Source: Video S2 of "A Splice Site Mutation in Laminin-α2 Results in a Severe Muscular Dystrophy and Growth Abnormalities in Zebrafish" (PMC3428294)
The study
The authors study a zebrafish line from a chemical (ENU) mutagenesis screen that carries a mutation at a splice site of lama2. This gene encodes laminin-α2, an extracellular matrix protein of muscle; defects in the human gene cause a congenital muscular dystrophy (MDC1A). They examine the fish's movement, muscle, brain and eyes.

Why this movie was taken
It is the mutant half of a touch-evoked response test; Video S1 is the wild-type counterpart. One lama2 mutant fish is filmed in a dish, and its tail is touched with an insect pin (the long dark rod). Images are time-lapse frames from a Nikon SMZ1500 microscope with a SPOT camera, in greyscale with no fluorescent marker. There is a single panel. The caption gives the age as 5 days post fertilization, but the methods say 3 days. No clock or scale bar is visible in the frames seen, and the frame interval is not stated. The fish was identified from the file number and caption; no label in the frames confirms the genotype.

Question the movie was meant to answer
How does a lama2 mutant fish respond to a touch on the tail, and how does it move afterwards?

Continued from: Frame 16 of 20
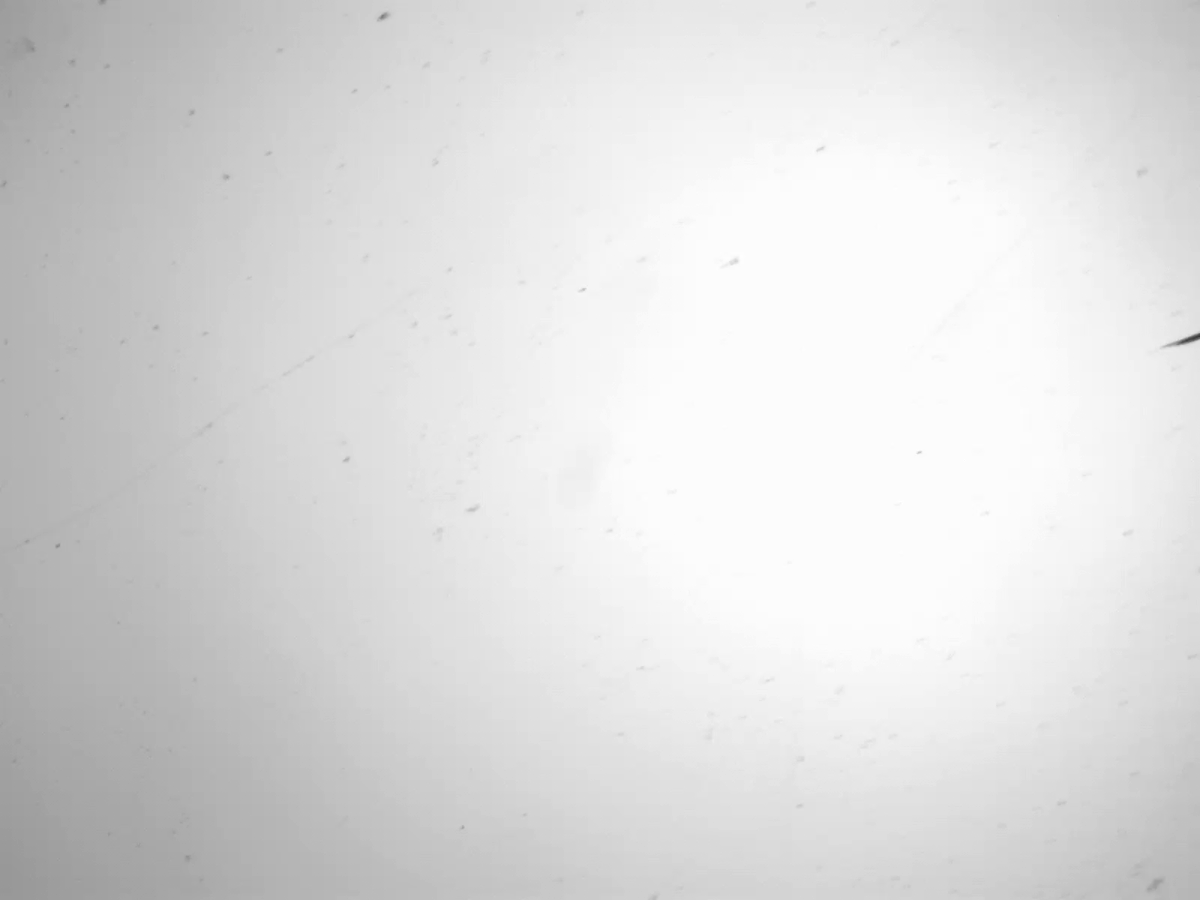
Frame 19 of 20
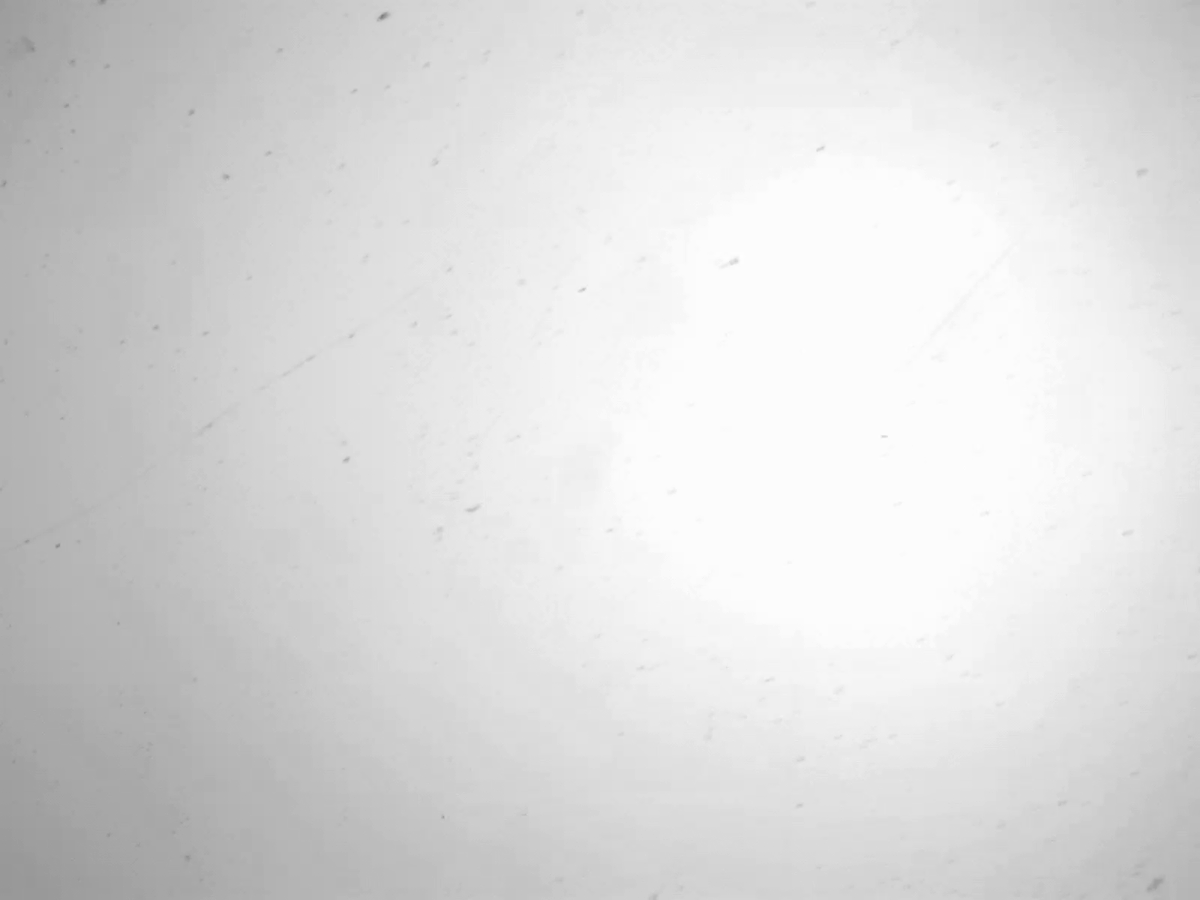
The larva leaves the field of view, probably in another brief swimming bout after a rest. The tail tip first holds almost still for one interval, shifting only slightly sideways, and is gone in the next frame, with no pin in view to prompt it. Particles in the water keep drifting slowly the opposite way, so current did not carry it out. Renewed firing of the spinal circuit and myotome contraction best explain a pause followed by a sudden exit, as in the earlier bouts. But only the tip remained visible, so a small advance, or a swing of the tail as the hidden body turned, would be enough. The speed and length of this movement are unknown.

Overall, this fish still moves after the touch test and restarts without another visible touch, which argues against complete paralysis. Whether its short bouts reflect weak fibre anchorage needs the wild-type movie, and damage at the myosepta would need muscle imaging.

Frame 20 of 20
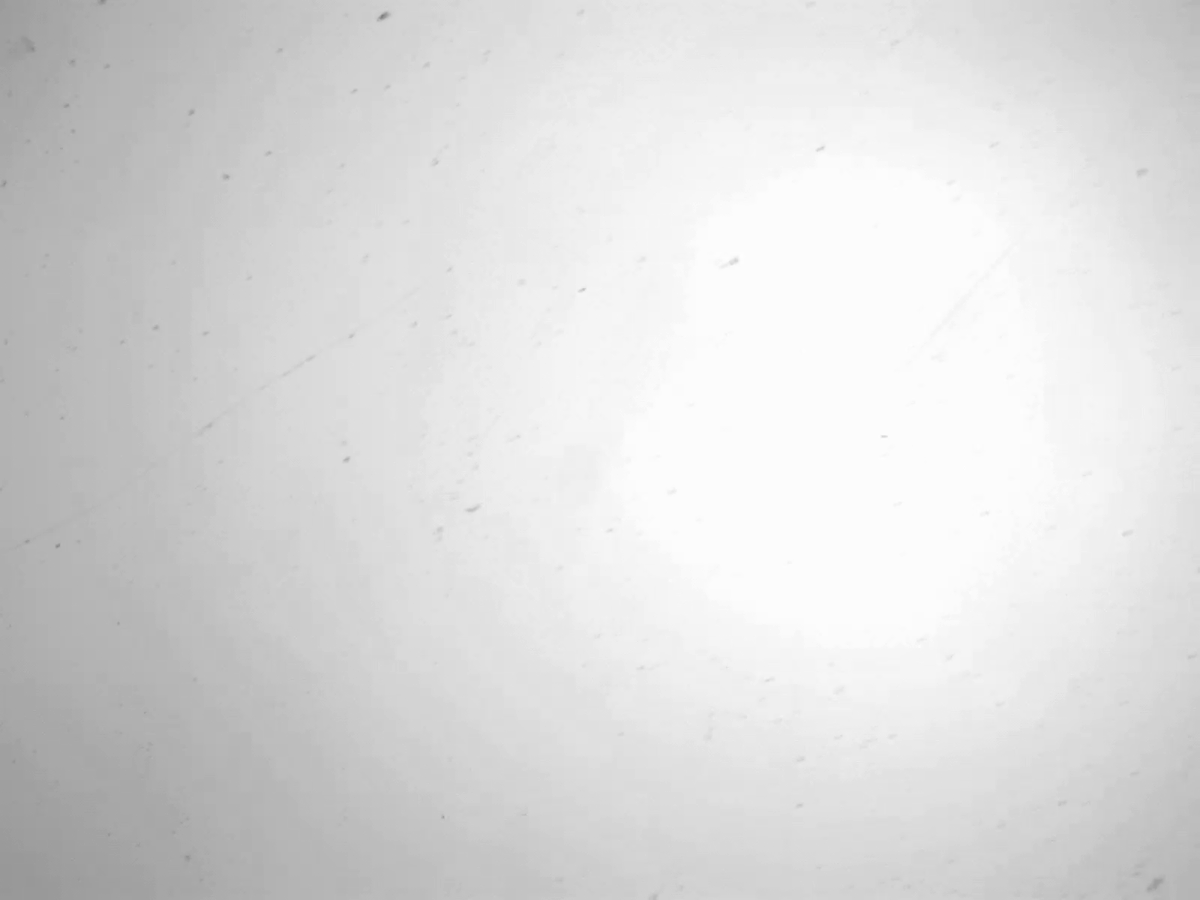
The larva's behaviour cannot be followed any further, because the last frame is probably a repeat of the one before and adds no new time. Two specks that had drifted opposite to the fish's travel, right up to the previous frame, sit in exactly the same places here. It would be unlikely for the water to stop so abruptly at both specks. The larva's absence in this frame therefore does not show that it stayed away, rested or swam on.

The firmest evidence remains the earlier S-shaped tail beat and repeated advances without the pin: spinal circuits and enough myotome fibres were still working to swim. The empty field is not evidence of fatigue or recovery. Whether loss of laminin-α2 weakened each bout, by letting fibres detach at the myosepta, cannot be decided here.

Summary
Touch-sensitive neurons normally activate hindbrain and spinal circuits, and myotomes pull on the myosepta to bend the body. Laminin-α2 helps anchor muscle fibres there. Times are frame numbers, as the interval is unknown.

In frames 1-2 the pin crosses the larva, which stays in place; the hook in its tail is probably light bent by the water surface around the pin. By frame 3 the larva has advanced about 0.7 body length and turned right, and by frame 4 it has nearly stopped. With the pin gone, it makes a small advance at frame 6 and stops again at 7. At frame 8 it has turned left, and at frame 9 it forms an S-shaped tail beat, direct evidence of bending on both sides. It advances again at frame 11, pauses, and bends to the right at frame 13; that bend relaxes by frame 14. The tail tip travels only about one body length from frame 3 to 16, and the larva has left by frame 18. Frame 20 probably repeats frame 19.

Two specks drift slowly, opposite to the larva, up to frame 19. This makes current an unlikely cause of the advances, though flow beside the fish was not measured.

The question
The movie answers the question partly. The larva moves away headfirst while the pin withdraws (frames 2-3), so a touch response is likely, although contact and the start of movement are not resolved and a push could contribute. It nearly stops by frame 4, then moves in short steps without the pin (by frames 6, 8, 11, 13 and 15). It is therefore not paralysed, and both sides of the tail can bend.

The wild-type fish in Video S1 gives a contrast. It lies still while the pin crosses it in frames 1-4, then by frame 5 its tail tip has moved about 2 body lengths and its head has left the view; the tail then stays almost still to the end. The mutant's largest step is about a third of that. This fits a weaker escape, but it is one fish of each kind, the frame intervals are unstated, and a step may catch only part of a bout. Reduced speed and stamina are not proven, and fibre detachment is not visible. In another lama2 mutant, larval muscle makes less active force (PMC4633184), so weakness is plausible. The genotype rests on the caption.

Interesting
1. The mutant restarts repeatedly after near-stops with no second visible touch, whereas the wild-type fish makes one large move and then rests. The mutant's first escape may have been too weak to carry it clear, or the touch may have left it aroused. Restarting is fairly certain; the cause, and whether it differs with genotype, are not. High-speed filming of siblings with motor-nerve recordings, then repeated touches, would separate central pausing from muscle fatigue.

2. The pectoral fins open at the small step in frame 6, then partly fold by frame 7. Fin muscle may be relatively spared and assist slow swimming, as wild-type fins do (PMC3281131), but passive opening is possible. Confidence in this explanation is low. High-speed fin tracking, with fibre imaging in fin and trunk muscle, would test this.

3. The larva keeps its back up while its head is visible and returns to a nearly straight body between bends (frames 3 and 10). This suggests working balance control and no gross, lasting one-sided trunk contracture. Confidence is moderate for posture while visible, but low for muscle integrity. Tilt tests would probe balance; polarized-light (birefringence) imaging or labelled fibres would reveal hidden detachment. Evans blue dye could miss it, because detached fibres in another lama2 mutant keep their membranes intact (PMC7364686, PMC4633184).

